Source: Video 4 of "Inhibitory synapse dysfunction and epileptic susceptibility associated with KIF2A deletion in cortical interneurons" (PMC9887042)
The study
The authors delete KIF2A, an atypical kinesin that depolymerizes microtubules, in mouse forebrain GABAergic neurons (Dlx5/6-Cre-eGFP crossed with Kif2a floxed mice), and examine interneuron migration, inhibitory synapses and behaviour.

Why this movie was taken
It belongs to a control/mutant pair of tracking movies at the mid-cortical position. By file number it is Movie S4, the Dlx5/6-Kif2a cKO slice; no label in the frames confirms the genotype, so the control (Movie S3) cannot be excluded. Coronal slices, 250 µm thick, from E13.5 embryos were filmed with a 10x objective. The Dlx5/6-Cre-eGFP line marks the interneurons, shown here as dark on a pale background. Coloured dots and lines are manual tracks (MtrackJ), one colour per tracked cell. Single panel; each image combines 5 planes 4 µm apart. The methods give one image every 2 min for 8–12 h, with 6 h analysed; how the 459 frames map onto this is not stated. No clock or scale bar.

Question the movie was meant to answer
How do individual interneurons move in the cortex: how far, how fast and in which direction?

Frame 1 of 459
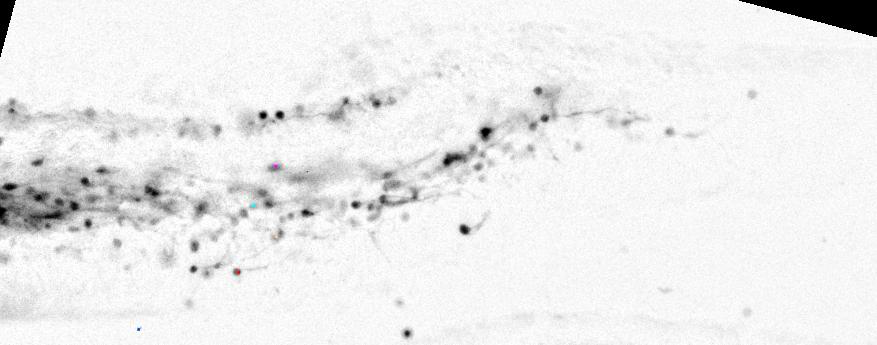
Inhibitory interneurons are invading the embryonic cortex in this slice. They are born in the ganglionic eminences of the ventral forebrain and migrate tangentially into the cortex. The Dlx5/6-Cre-eGFP reporter marks them, leaving the surrounding radial glia and excitatory neurons essentially unseen.

The cells are densest at one end, presumably the ventral entry side, and thin out to a few scattered cells ahead. They follow a thick stream and a thinner parallel one, probably the deep intermediate/subventricular route and the marginal-zone route known at E13.5. Several somata near the front and flank carry a thin leading process, mostly pointing away from the crowded end, so these cells are already polarized for advance. Some round cells show no process, whether pausing, out of focus or unhealthy.

In other work, such neurons move in steps: the leading process extends and branches to sample guidance cues, then the centrosome and nucleus are drawn forward, with actomyosin contracting behind. KIF2A removes tubulin from microtubule ends, so its loss could disturb process growth, branching or nuclear movement. Tracking asks how far, how fast and in which direction individual cells travel. The tracks are still only starting points, so one frame cannot reveal a defect, and the genotype, probably cKO, is unconfirmed.

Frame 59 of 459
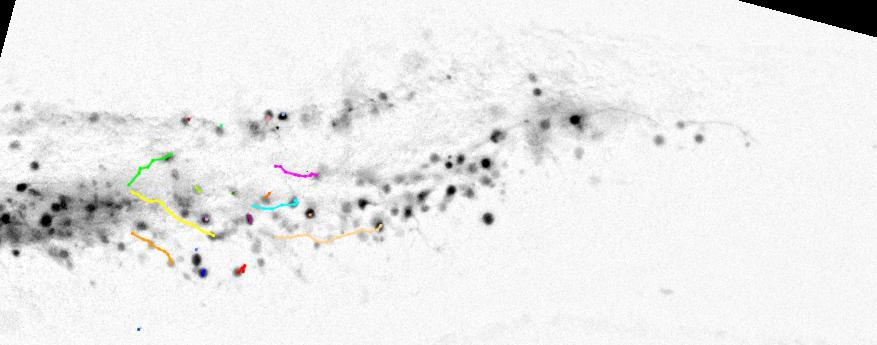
The interneurons are moving individually rather than as a sheet: a few travel far while neighbours stay put. The longest early track follows a cell along the thick stream away from the crowded end, advancing unevenly as bursts and near-pauses until about frame 43. This fits the stepwise mode, although its nucleus and swelling are not resolved. Two others covered most of their distance early and then slowed or stopped, while several tracked cells, including those in the thinner stream, barely shifted.

Between about frames 22 and 40, three cells start to leave the dense stream obliquely, one toward the thinner stream and two toward the opposite flank. One of these has a thin process ahead of its soma, and the soma advances in that direction, so the process probably sets its course. At the front, a cell now sends a long process into nearly empty cortex.

The isolated flank cell first advances toward its process, which shortens as the soma moves up; by about frame 20 the process is gone and the cell is round and still. The end of a step, retraction or stress could all leave it like this. Such mixed motility could reflect normal pausing, slice health or KIF2A loss; this movie alone cannot separate them.

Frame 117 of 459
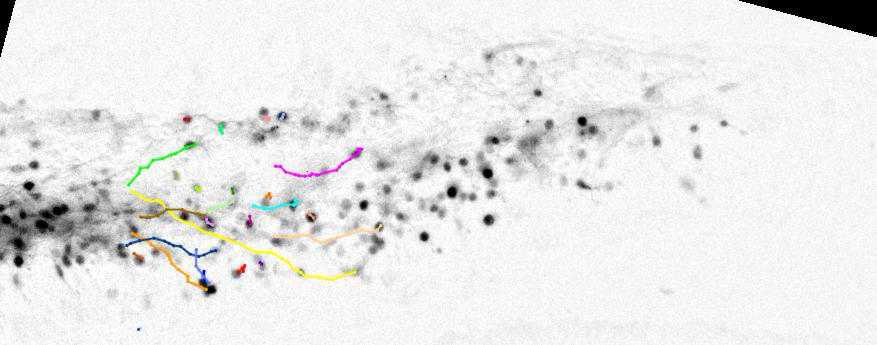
The interneurons keep switching individually between travel and rest. The longest-tracked cell crosses the stream's flank almost steadily, slowing briefly in the 70s, then bends to run parallel to the stream, so leaving it did not mean losing the overall heading. The cell bound for the thinner stream rests until about frame 98, shows a thin process ahead, and its soma then advances the same way. This supports the process-first cycle, though the motors pulling the nucleus remain unseen.

Another cell bursts toward the thinner stream between frames 69 and 81, then halts. An oblique leaver stops beside a dark pair of somata. One of that pair is itself travelling: it closes on its neighbour by about frame 76 and slides past it to the leaver by about 105, so contact does not stop every cell here. Two newly tracked cells advance out of the crowded region, while spindle-shaped, untracked cells head away from its flank.

At the front, the soma behind the long process rounds up and loses its visible link to it by about frame 62. The near part of the process then thickens from about 70, and a compact soma sits there by 80–88 with the tip still ahead. Either a slender second cell owns this process and its nucleus moved into view, or a nucleus advanced along it. Whether the long rests reflect KIF2A loss is not clear.

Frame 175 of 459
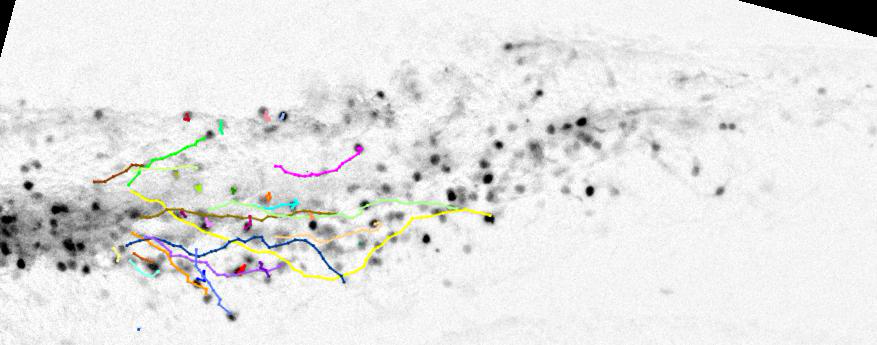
The interneurons are now correcting course as well as travelling. The longest-tracked cell, which had swung out along the flank, turns back and rejoins the stream by about frame 165, so its detour looks like exploration, perhaps guided by attractive and repellent cues. Two cells run almost straight along the stream, one of them very far, while another follows it and then veers toward the deep flank after frame 156. Many tracked neighbours hardly move. Rapid travel beside prolonged rest argues against a slice-wide loss of health, but not against a partial KIF2A effect.

The dark soma that slid past its neighbours now leaves them: it is clear of the oblique leaver by about frame 145 and keeps moving away from the stream, while the two left behind scarcely shift. Near the front, one of the two leading cells closes on the other and stops beside it; the approach argues against these being daughters of a recent division. A faint cell with a thin process now appears farther ahead in sparse cortex, and its soma steps forward between frames 156 and 165.

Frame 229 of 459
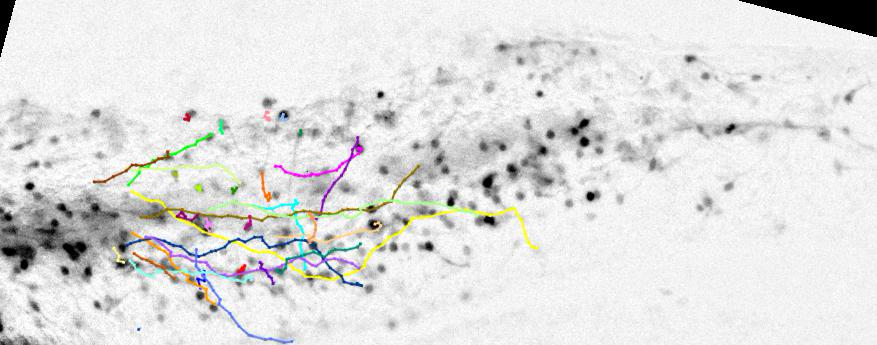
Several interneurons are now turning out of tangential travel and crossing between routes. The longest-tracked cell advances a little farther along the thick stream, bends sharply away from it toward the presumed deep side between frames 193 and 211, then slows and grows faint in sparse cortex.

Another stream follower turns obliquely toward the thinner stream and halts by about frame 220. From frame 211, one cell crosses from near the thinner stream back toward the thick one, while another cuts across the thick stream toward its opposite flank. One tracked cell that had been resting begins to run back toward the crowded end from about frame 180, passing a neighbour that is advancing the other way. Such opposed traffic argues against tissue drift and suggests that cells choose directions individually, though the cues are unseen. In other work, interneurons also switch between tangential and radial or oblique migration (PMC10538647).

More cells now occupy the distal cortex, some along a long, thin process-bearing path, so the front is finally gaining ground. Spindle-shaped cells also flank the crowded region, while many tracked cells stay put. Turning is clearly possible here; whether its frequency is abnormal requires the control.

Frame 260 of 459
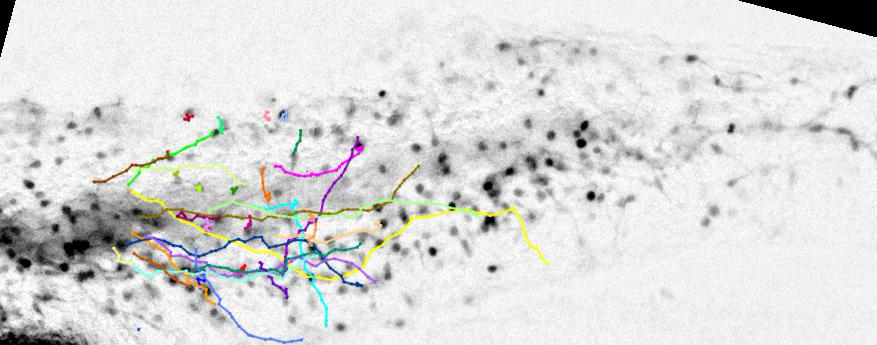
Interneurons are still choosing directions individually, and some now travel backward. The cell that set off toward the crowded end around frame 180 keeps running that way along the deep side of the thick stream, while a neighbour advances the opposite way until about frame 245. Opposed travel within one stream strengthens the case against tissue drift. In other work, normal interneurons often reverse polarity, but only briefly (PMC11412908); how these cells turned round is not resolved here.

The cell returning from the thinner stream enters the thick one, bends backward, and from about frame 248 also heads toward the crowded end. Another leaves the thinner route by a short inward move. The cell cutting across the thick stream reaches the opposite flank by frame 245, then slows sharply. The longest-tracked cell fades as its last steps are marked, and no soma lies at its track's end by about frame 250; it has probably left the imaged depth, so its later track says nothing about rest.

At the front, a process-bearing cell advances along the long distal path. A new dark, textured mass appears along the deep edge of the crowded end from about frame 230 and spreads along that edge. Dense arriving interneurons could produce this, but so could tissue moving into focus.

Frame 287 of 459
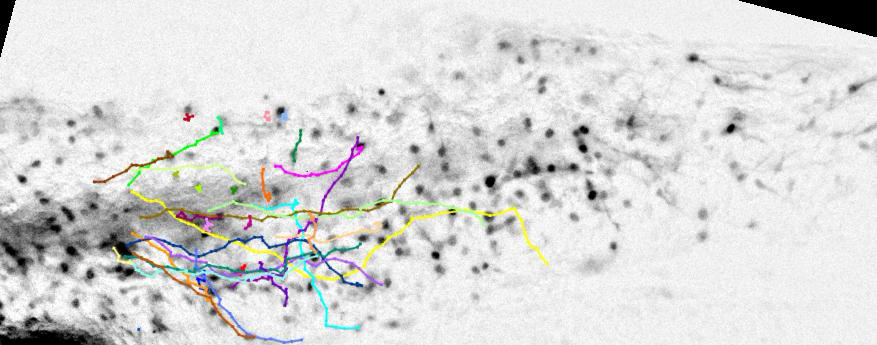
The interneurons are still turning and reversing one by one, with no shared change of direction. The first backward-running cell reaches the crowded end by about frame 287, so this is a sustained return rather than a brief recoil. The cell that came back from the thinner stream follows it, running toward the crowded end through this whole interval. Two independent returns suggest that the backward heading is not one cell's accident. The cell that crossed the thick stream rests at the opposite flank, then turns sharply and runs parallel to the stream by frame 278 before slowing. It has resumed tangential travel outside the stream, as the longest-tracked cell did earlier. Another cell runs obliquely out of the crowded region between about frames 266 and 287, along nearly the same line as an earlier leaver; shared cues or tissue fibres could explain this.

At the crowded end, some clustered cells shift forward around frames 269–278, leaving others behind. The haze within the stream then lightens, so its earlier darkening was not lasting build-up, but the dark mass along the deep edge keeps spreading. Distally, a long process lies beside aligned somata by frame 287, and a star-like cluster of processes appears farther ahead, perhaps branching or overlapping cells.

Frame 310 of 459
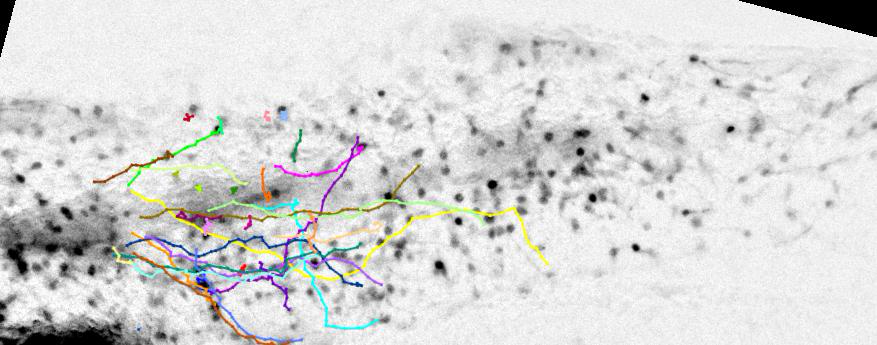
The interneurons mostly rest or adjust over this interval, while a few make short, separate advances. The cell that crossed the thick stream takes another step parallel to it by about frame 295 and a small one by 303. The latest oblique leaver continues alongside its predecessor's route. The cell that came back from the thinner stream ends its return along the flank by about frame 301, having crossed the thick stream and then run back beside it.

In sparse distal cortex, two cells make process-led steps. In the first, a process stretches ahead of a soma around frames 295–306; the soma moves into it, and by 310 a compact dark soma lies well along that line. In the second, a soma with a long process ahead at frame 303 advances along it by 308–310. The process first and the soma after fits nuclear translocation into the leading process, though the nucleus itself is not marked. Nearby, the aligned chain breaks into separate somata and the star-like cluster fades, so neither was a lasting structure; retraction, dispersal or focus could explain this.

At the crowded end, a dark clump disperses or leaves focus by about frame 299, while neighbouring somata hold position. Such rests could be normal or reflect KIF2A loss.

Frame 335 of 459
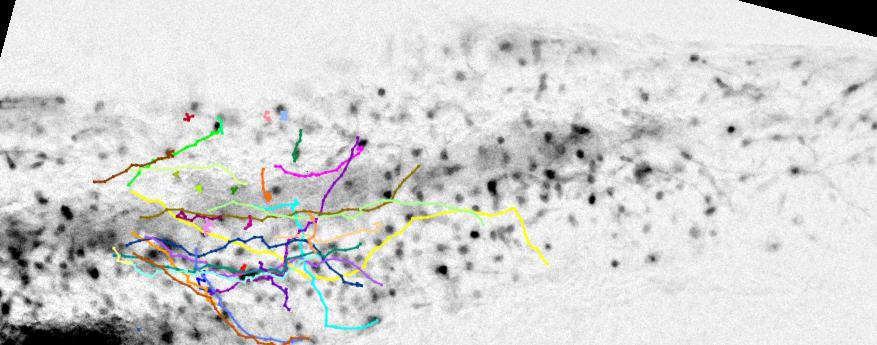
Several untracked interneurons now advance together from the crowded end. A dark group along one edge of the thick stream shifts forward between about frames 310 and 323, then loosens into separate somata by frame 331, so its members probably share a route while each keeps its own pace. An elongated soma within the stream and a round one beside it hardly move, which again argues against tissue drift. Farther back, somata line up obliquely out of the stream by about frame 323 and remain so, perhaps following a common path, although individual cells cannot be traced through it. The dark mass along the deep edge has by now extended far forward from the crowded end.

Tracked cells mostly rest: the latest oblique leaver gains a little ground and the stream-crosser stays put. Distally, the compact soma creeps a short way and stops by about frame 327, and other somata bear long, thin processes by frame 335. Process growth therefore remains possible here, but whether its length or branching is altered by KIF2A loss needs the control.

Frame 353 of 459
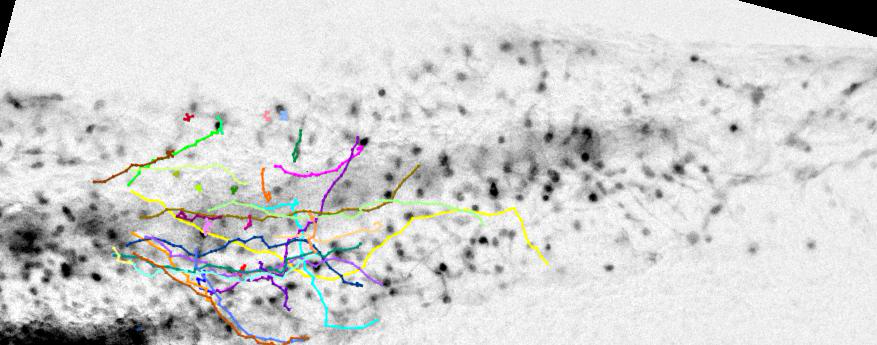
The interneurons at the crowded end are still leaving in separate steps. A dark soma at the base of the thick stream appears to jump forward between frames 338 and 341, hold until about 344, then advance again by 350 and stop close to a round neighbour. That neighbour and the spindle-shaped cell above hardly move, so this is not tissue drift. Jump-and-hold movement fits repeated nuclear translocation, though crowding makes the cell's identity between images uncertain. In the thinner stream, one of two adjacent cells moves ahead by about frame 341 and then rests, leaving its partner behind.

Where the stream thins distally, a dark group of somata stretches from about frame 341 and splits: one soma draws ahead between about 344 and 350 while the other stays, another case of cells sharing a place but stepping alone. Fine oblique processes become clearer around them from about frame 344. Most of their bearers show little net advance, so they may be exploring or simply coming into focus.

No track lengthens clearly here. Some tracks have simply ended, so static tracks cannot by themselves be taken as evidence of a KIF2A defect.

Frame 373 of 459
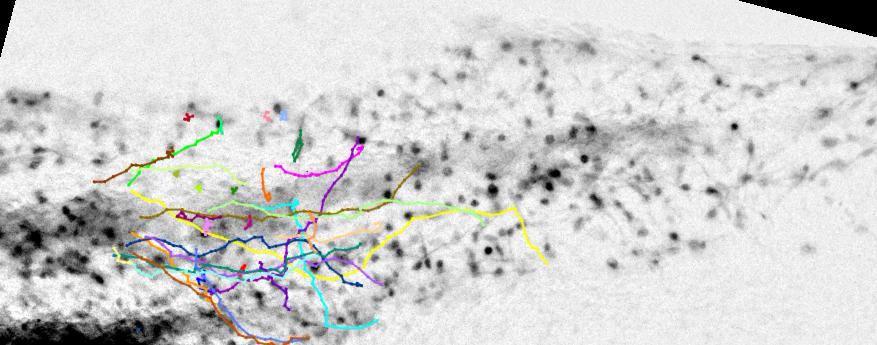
Interneurons at the crowded end keep taking separate steps, and one apparently passes a resting neighbour. A dark soma behind a spindle-shaped cell sends a dark link to it by about frame 356 and overlaps it by 358–362. An elongated soma then emerges ahead by 364–366, fades, and a dark soma lies farther along by 373, while the spindle cell barely shifts. If these are the same mover, which crowding and the fading leave uncertain, a resting cell does not block its route. The dense clump behind them loosens into distinct somata from about frame 363, through small displacements or a change in focus.

A tracked cell that earlier stepped inward from the thinner route retraces its path by about frame 367, turning its track into a narrow loop. A faint process now lies ahead of it, pointing back toward that route, so it has probably repolarized. Tracking has therefore not ended for every cell.

Distally, the oblique processes are sharpest around frame 360 and less distinct by 366–373 while most somata hold position, consistent with retraction after exploration or with lost focus. Neither the reversal nor the resting cells identify a KIF2A effect.

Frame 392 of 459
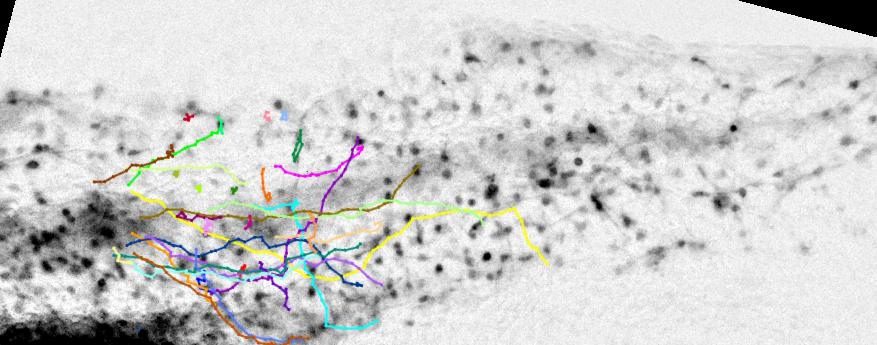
Interneurons in the crowded region are spreading out of a compact group while their neighbours rest. A dark clump in the thick stream stretches between about frames 376 and 383 into an oblique chain reaching toward a paired soma ahead. The pair stays put, so this is not tissue drift. The chain then partly loosens by frame 392, consistent with cells sharing a path but stepping separately, though overlapping somata prevent following each one. A second cluster beside it opens into a row. Just beyond, a dark soma creeps forward and rounds up, while a spindle-shaped cell appears ahead of it from about frame 383, by migration or by entering focus.

Distally, a star-like group sends out several long processes, clearest around frames 383–389 and still present at 392, while a round soma nearby stays equally sharp throughout. That makes real process extension likelier than a change of focus, although overlapping cells may share the star. The looping cell edges a little farther toward the thinner route by about frame 379, a thin process still ahead of it. No other track gains clearly, so these frames add little to the measured speeds or to the KIF2A question.

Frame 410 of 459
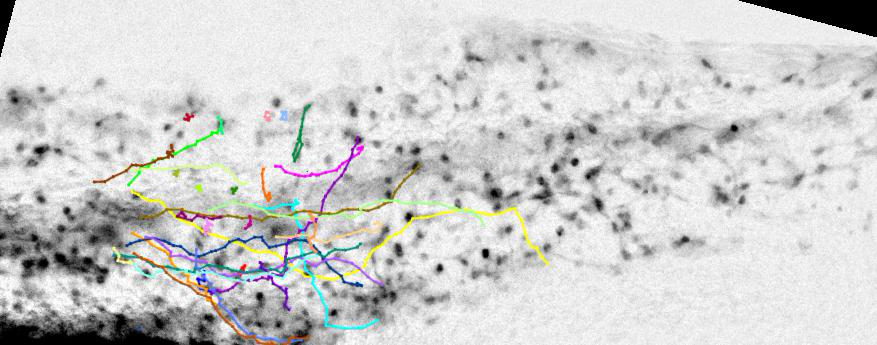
The interneurons mostly hold position or shuffle locally, but one tracked cell makes a clear process-led jump. The cell that had been looping near the thinner route rests until about frame 404 with a long, thin process ahead of it, pointing toward the presumed pial side. Its track then runs along that process, past the point where the cell was first tracked, by 408 and nearly stops. Reversal has thus led into sustained travel in the new direction. A rest behind an extended process followed by a sudden displacement fits stepwise nuclear translocation, though the nucleus is not marked, the soma is faint, and manual tracking may exaggerate the abruptness.

In the crowded region, the oblique chain loosens by about frame 401; its leading soma barely moves as those behind disperse or lose focus. Beside it, a row gains a dark soma at its rear while its front members stay put, so cells may queue along a shared path, or one merely enters focus.

Distally, the star-like group has drawn in to compact, adjacent somata by about frame 398 and shows only short projections afterward, so its long processes were temporary. One jump cannot separate normal pausing from KIF2A loss.

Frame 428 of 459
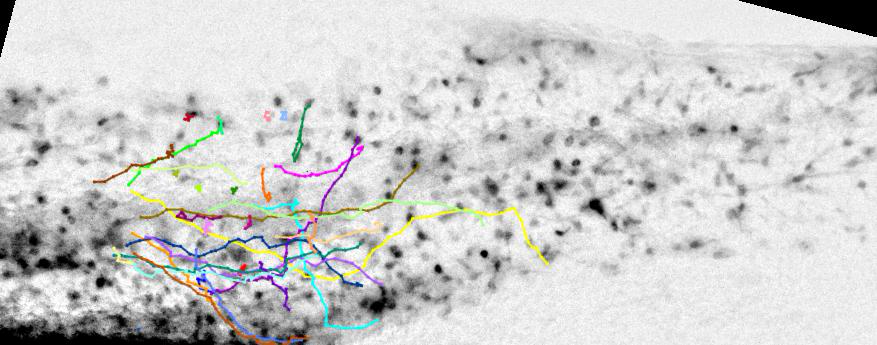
Interneurons appear to gather at two places along their route while most others rest. Where the thick stream thins distally, separate somata form an oblique chain by about frame 422 and then a compact, dark clump with short projections by 425–428. Nearby somata hold position, so tissue drift is unlikely. The cells may be converging on a shared path or piling up behind a paused one, but overlap in depth could look the same. A second dark clump persists from about frame 416 along the stream's deep edge, beside the ends of two tracks, and darkens by 428. Arrivals or a change in focus could explain it.

At the crowded end, the row of somata tightens around frame 416 and reopens by 419–422, while the soma below its leading end barely moves. This weakens my earlier queueing idea, since the row makes no clear advance. Distal processes still appear, but no track clearly lengthens. The clumps cannot be assigned to KIF2A loss without the control.

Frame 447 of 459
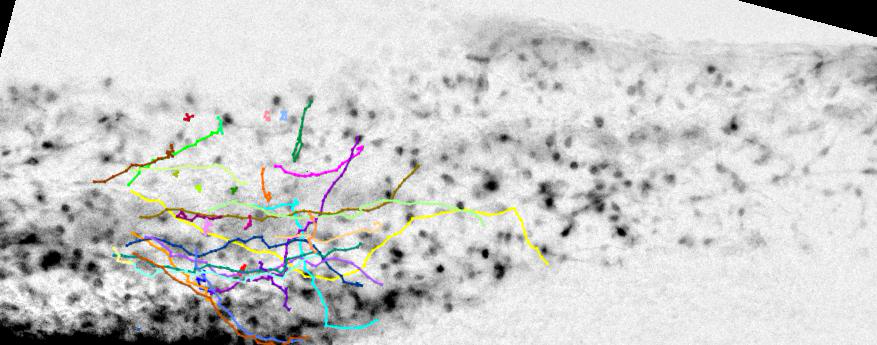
One of the two gatherings of interneurons comes apart, while the other holds together and creeps forward. Where the thick stream thins, the compact clump opens into an oblique chain by about frame 431, then into separate, rounded somata by 441–447. Cells probably shared a path briefly and then stepped on individually, though somata overlapping at different depths would look similar. This weakens my pile-up idea. The clump at the stream's deep edge stays compact but shifts slowly ahead along that edge, with fainter somata strung out in front of it from about frame 437, so these cells may be moving as a loose file.

At the crowded end, an elongated untracked soma seems to advance fairly steadily out of the haze along the start of an earlier traveller's route, while a small pair of somata behind it holds still. The path therefore remains permissive late in the recording. Below, dark somata repeatedly merge and separate, ending as one compact clump and a few single cells, with no clear net advance. The formerly looping cell edges slightly farther along its new course; most tracks are unchanged, adding little on KIF2A.

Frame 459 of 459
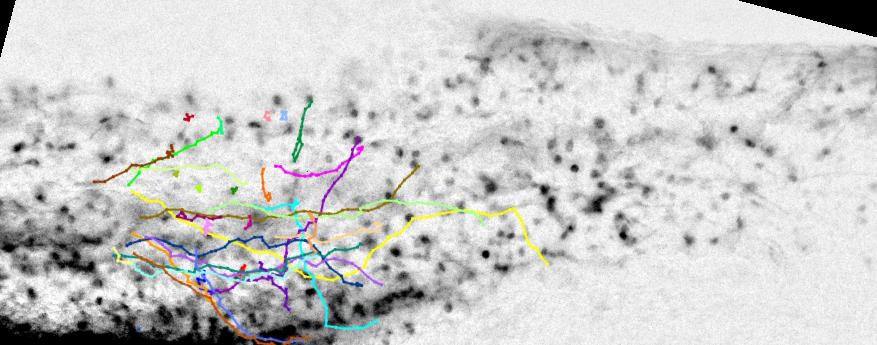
An interneuron near the rear of the thinner stream makes one of the clearest steps of the recording. At frame 449 its stationary soma has a process ahead, thickened close to the soma by 450–451; the body stretches forward around 453, and by 455 a compact soma sits farther along that line, with a small remnant behind, then almost stops. This fits two-stroke migration: a swelling forms in the leading process, then the nucleus is pulled or pushed into it, and the trailing part is left to retract. The organelles are unseen, and a second, overlapping cell could look similar. Another soma enters behind it along the same line, while a round neighbour holds still.

At the crowded end, the compact clump splits by about frame 453 and its somata re-form a loose row, confirming it was a temporary gathering. At the deep edge, the creeping clump draws out into a long oblique chain by frame 459, probably as its cells advance one after another. No track clearly lengthens.

These cells still take steps, turn and reverse late in the recording. If this is the cKO, losing KIF2A does not abolish migration; altered speed, pausing or direction requires comparison with control tracks.

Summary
Cortical interneurons born in the ventral forebrain invade the cortex by stepwise tangential migration: a leading process explores, then the soma follows in bursts. At frame 1, Dlx5/6-Cre-eGFP cells form two streams that are sparse ahead. By frames 59–117, individual cells surge and pause, and some leave the thick stream obliquely. The longest-tracked cell rejoins the stream by about 165, turns out again at 193–211, and fades from view by about 250. Two cells run back toward the crowded end (180–287 and 248–301), and from 211 others cross between routes. The distal cortex, nearly empty at first, is populated by 229. From about 230 a dark mass spreads along the presumed deep edge. By 459 somata are scattered between and beyond the original streams. Few tracks lengthen after about 335, partly because tracking ended, but process-led steps continue (295–310, 404–408, 449–455). Nuclear translocation by motors and actomyosin is known from other work and unseen here.

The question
The movie answers this partly. Distance varies widely: the longest track spans nearly half the field, several cover a fifth to a third, and by my count about a third (12 of 34) barely leave their start. Speed is uneven, with bursts and long rests (59–117, 404–408), but gives no absolute values: there is no scale bar, and 459 images at 2 min would last about 15 h, longer than the stated recording. Most long tracks run along the streams away from the crowded end, with oblique exits, crossings (211–245) and sustained backward runs. The legend of Movie S4, which this file matches by number, calls it the cKO and says stationary cells are more numerous than in the control. In the control movie I count roughly 6 stationary tracks of about 40, in the same sense, but that is one slice each and the tracked cells were chosen by hand. If this is the cKO, migration persists without KIF2A, with more cells resting.

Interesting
1. Opposed traffic shares one stream (180–301), and two cells keep a backward heading for about 50 to 100 frames. Normal interneurons reverse often but very briefly in culture (PMC11412908), so long returns might reflect altered polarity, or simply local cues. I am confident of the backward runs, but not of their mechanism. Centrosome and nuclear labels, with local CXCL12 or its blockade, could test whether a trailing process takes over.

2. The streams lose their separation as somata fill the space between them (1 versus 229–459), while the dark mass extends along the deep edge of the crowded end (230–459). Its front advances at about the net pace of the longest-tracked cell, which would suit a deeper wave of arrivals. My confidence is moderate for the dispersal and low to moderate for the wave, since focus, rising reporter signal or tissue swelling could darken the edge. Volumetric imaging with photoconverted cohorts would test it.

3. Somata gather and separate within tens of frames (376–401, 422–447), and one deep-edge clump creeps forward before drawing out into a chain (428–459). They may share a path or touch briefly. My confidence is low because depths overlap. Sparse two-colour labelling with membrane and calcium reporters could reveal real contacts.

